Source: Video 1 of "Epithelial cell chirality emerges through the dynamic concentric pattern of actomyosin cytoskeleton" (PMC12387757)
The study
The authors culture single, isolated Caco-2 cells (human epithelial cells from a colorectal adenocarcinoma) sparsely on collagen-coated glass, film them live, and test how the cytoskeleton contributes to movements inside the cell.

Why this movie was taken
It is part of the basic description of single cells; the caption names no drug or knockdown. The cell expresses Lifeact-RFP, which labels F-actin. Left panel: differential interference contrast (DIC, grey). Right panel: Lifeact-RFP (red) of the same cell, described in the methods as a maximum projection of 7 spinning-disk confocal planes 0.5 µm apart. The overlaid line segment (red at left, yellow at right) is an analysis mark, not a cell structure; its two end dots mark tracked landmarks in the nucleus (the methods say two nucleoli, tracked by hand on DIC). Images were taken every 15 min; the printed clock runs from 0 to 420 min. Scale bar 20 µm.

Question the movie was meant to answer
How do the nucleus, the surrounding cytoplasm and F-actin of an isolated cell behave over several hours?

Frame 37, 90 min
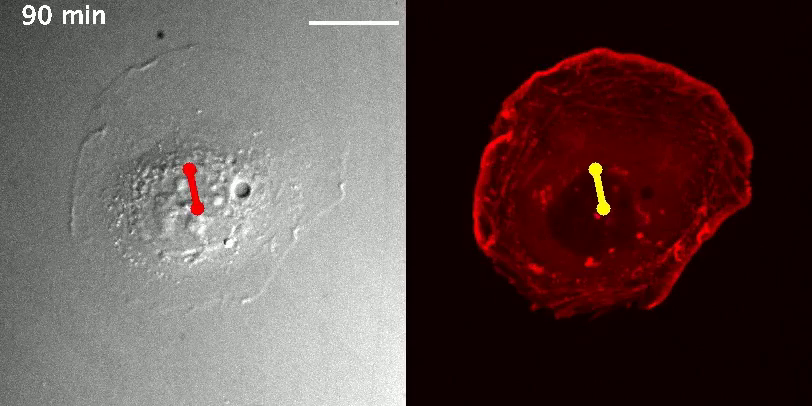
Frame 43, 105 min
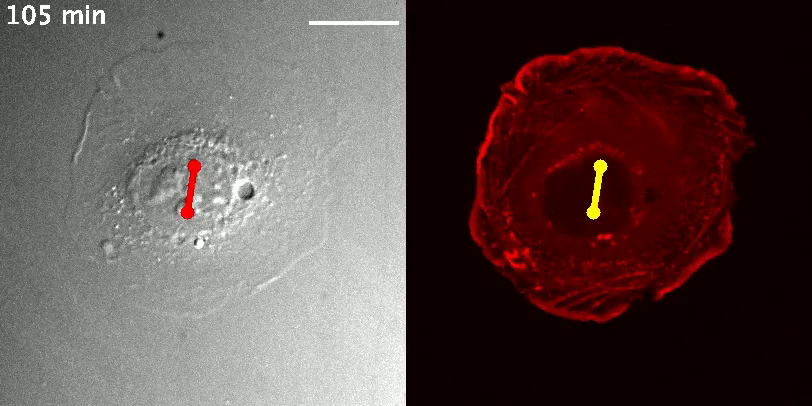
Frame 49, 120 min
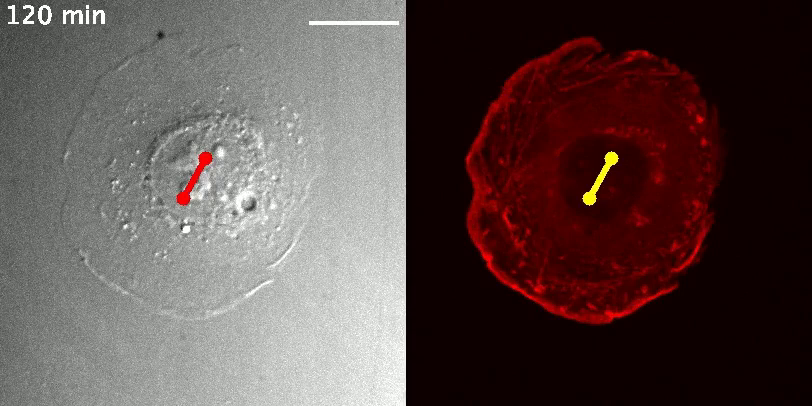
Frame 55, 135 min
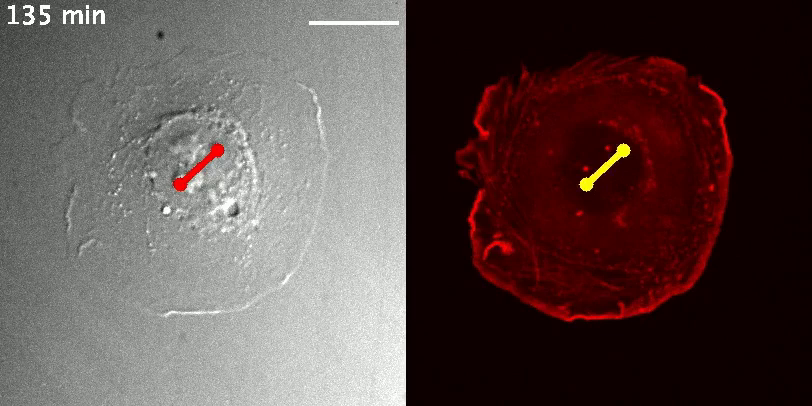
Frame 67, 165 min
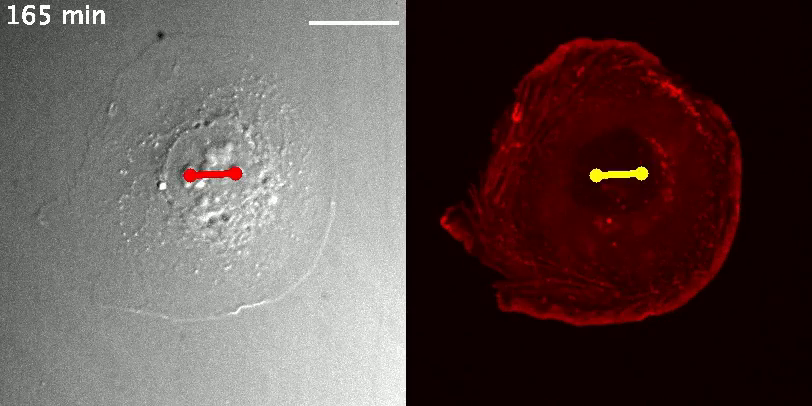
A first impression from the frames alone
One juxtanuclear patch seems to stay in register with the nucleus for more than a full turn. Seen, with identity matched only by eye: a hazy patch is right of the nucleus at 90 min, below it at 150-180 min, left at 210-240 min, above at 270-300 min, right again at 345 min and at lower right to below by 375-390 min. Its bearing relative to the nucleolar line stays roughly constant, within about 20°. The notes follow a bright granule and separate puncta, not this larger compartment. Established: Golgi, recycling endosomes and centrosome often share a juxtanuclear site. Inference: if the patch is that site, the centrosome-nucleus axis turns as a unit, unlike a nucleus spun past a stationary centrosome by dynein. This would fit the companion movie in which rotation persists in nocodazole.

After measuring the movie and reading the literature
Patch beside the nucleus turns with it
In one isolated gut epithelial cell, a hazy actin-reporter patch beside the nucleus keeps nearly the same position relative to the turning nucleus for about four hours, but the cytoplasm there turns at a similar rate and no marker identifies the patch, so a locked centrosome-Golgi unit is untested.

The claim kept is narrow: in one cell of one movie, a perinuclear Lifeact patch turns with the nucleus. The test the larger claim needs, a centrosome or Golgi marker, cannot be run here. A second, whether the patch slips less than neighbouring cytoplasm, was run and was inconclusive.

The nucleus turns 590 degrees clockwise in seven hours. I outlined it in all 29 images, unwrapped the Lifeact signal around it and subtracted the nuclear angle. A stripe then stands nearly still at about 260-280 degrees. It is above the ring median in 17 of 17 images from 150 to 390 min, during 337 degrees of rotation. With the turning rate left free, the best fit is 1.00 of the nuclear rate, interval 0.95-1.35. Random rotations did not reproduce it (p=0.0002), and a dish-fixed patch is excluded.

Several measurements cut against the first reader. The patch is barely above background at 90-135 min, so "more than a full turn" rests on faint ends. A second arc dominates the first 200 min and also turns with the nucleus, and unconstrained tracking switches between the two. The tight 6-7 degree scatter comes from a fixed window and overstates the register.

The mechanism is untested. DIC texture near the nucleus turns at 17-20 degrees per image against 21, so carriage by the cytoplasm is enough to explain the register and is the likeliest cause (about 0.65, inference). The paper reports this circulation, and shows actin blobs around the nucleus moving the same way. Its own profiles rise toward the ring, whereas my DIC rate falls outward, so slip between layers is unsettled.

Other movies do not repeat the register: 0 of 3 with a nuclear line. The EMTB and SMIFH2 cells show it only briefly; the nocodazole cell fits about 0.3 of the nuclear rate, in a lopsided cell. Video 4 has a compact juxtanuclear patch in 21 of 21 images whose bearing turns 126 degrees clockwise. But there the patch stays near the cell centre while the nucleus moves around it, and nuclear spin was not measured. It supports a lasting compartment, not register.

The nearest opened paper is the source itself. What is left as new is one cell's patch-to-nucleus register; no search returned a paper tracking it. A centrosome and a Golgi marker filmed with a nuclear marker, compared with the slip of neighbouring granules, would decide.

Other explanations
1. Centrosome/Golgi/endosome site turning as a unit with the nucleus: about 0.25-0.3. For: one-sided, juxtanuclear, long-lived; Video 4 has a compact patch in 21/21 images with MRLC-GFP signal 2.5-3.1 times the field median (bleed-through or autofluorescence not excluded). Against: no organelle marker; a second arc; weak before 135 min; no single microtubule focus seen by eye in Video 3. In Video 4 the patch stays near the cell centre (net shift 33 px) while the nucleus moves around it (82 px), so there the changing bearing comes largely from the nucleus orbiting, and nuclear spin was not measured.
2. Successive short-lived patches matched by eye: about 0.05 for 150-390 min; likely part of the account for 90-135 min.
3. Artefact: under 0.05. The 180-min image has a rescaled background but each image is normalised to itself; outlines are good from 105 min, poor before about 90.
4. A patch fixed in the dish while the nucleus spins: excluded for this patch; not excluded for an unseen centrosome.

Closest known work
Nearest opened: PMC12387757 (source, passages read). Same: nucleus, cytoplasm and actin blobs circulate clockwise together. Left as new: only the long-lived angular register of one patch with nuclear landmarks, in one cell. PMC10942803 (passages read): Golgi, lysosome and actin placement relative to the nucleus-centrosome axis in C2C12; static placement, no rotation tracking in the passages read. Abstract only: PMC6527183 (organelle-based cell chirality), PMC7290758 (Golgi can encircle the nucleus in G2, so a crescent need not mark a centrosome), PMC7759381 (organelles and F-actin co-move in egg extract). Dynein-driven rotation past a centrosome is recalled from memory; searches did not return it, so it is a lead only.

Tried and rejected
Free brightest-point and smooth-path tracking: switch between two arcs. Windowed slope: biased. DIC slip inside and outside the patch sector: low correlation, wide intervals, not informative; patch sector alone unusable. Microtubule centre in Video 3: none by eye. Nocodazole cell: best rate 0.2-0.4 of nuclear, opposite to register, but the cell is lopsided with a strong intensity gradient; not claimed as slip. SMIFH2 cell: register lost at 8-step lag (r 0.02); EMTB cell 0.12 at 8 steps. Video 4: first pipeline failed; patch bearing then tracked, nuclear spin not measured, nuclear outline faulty at 285 min.

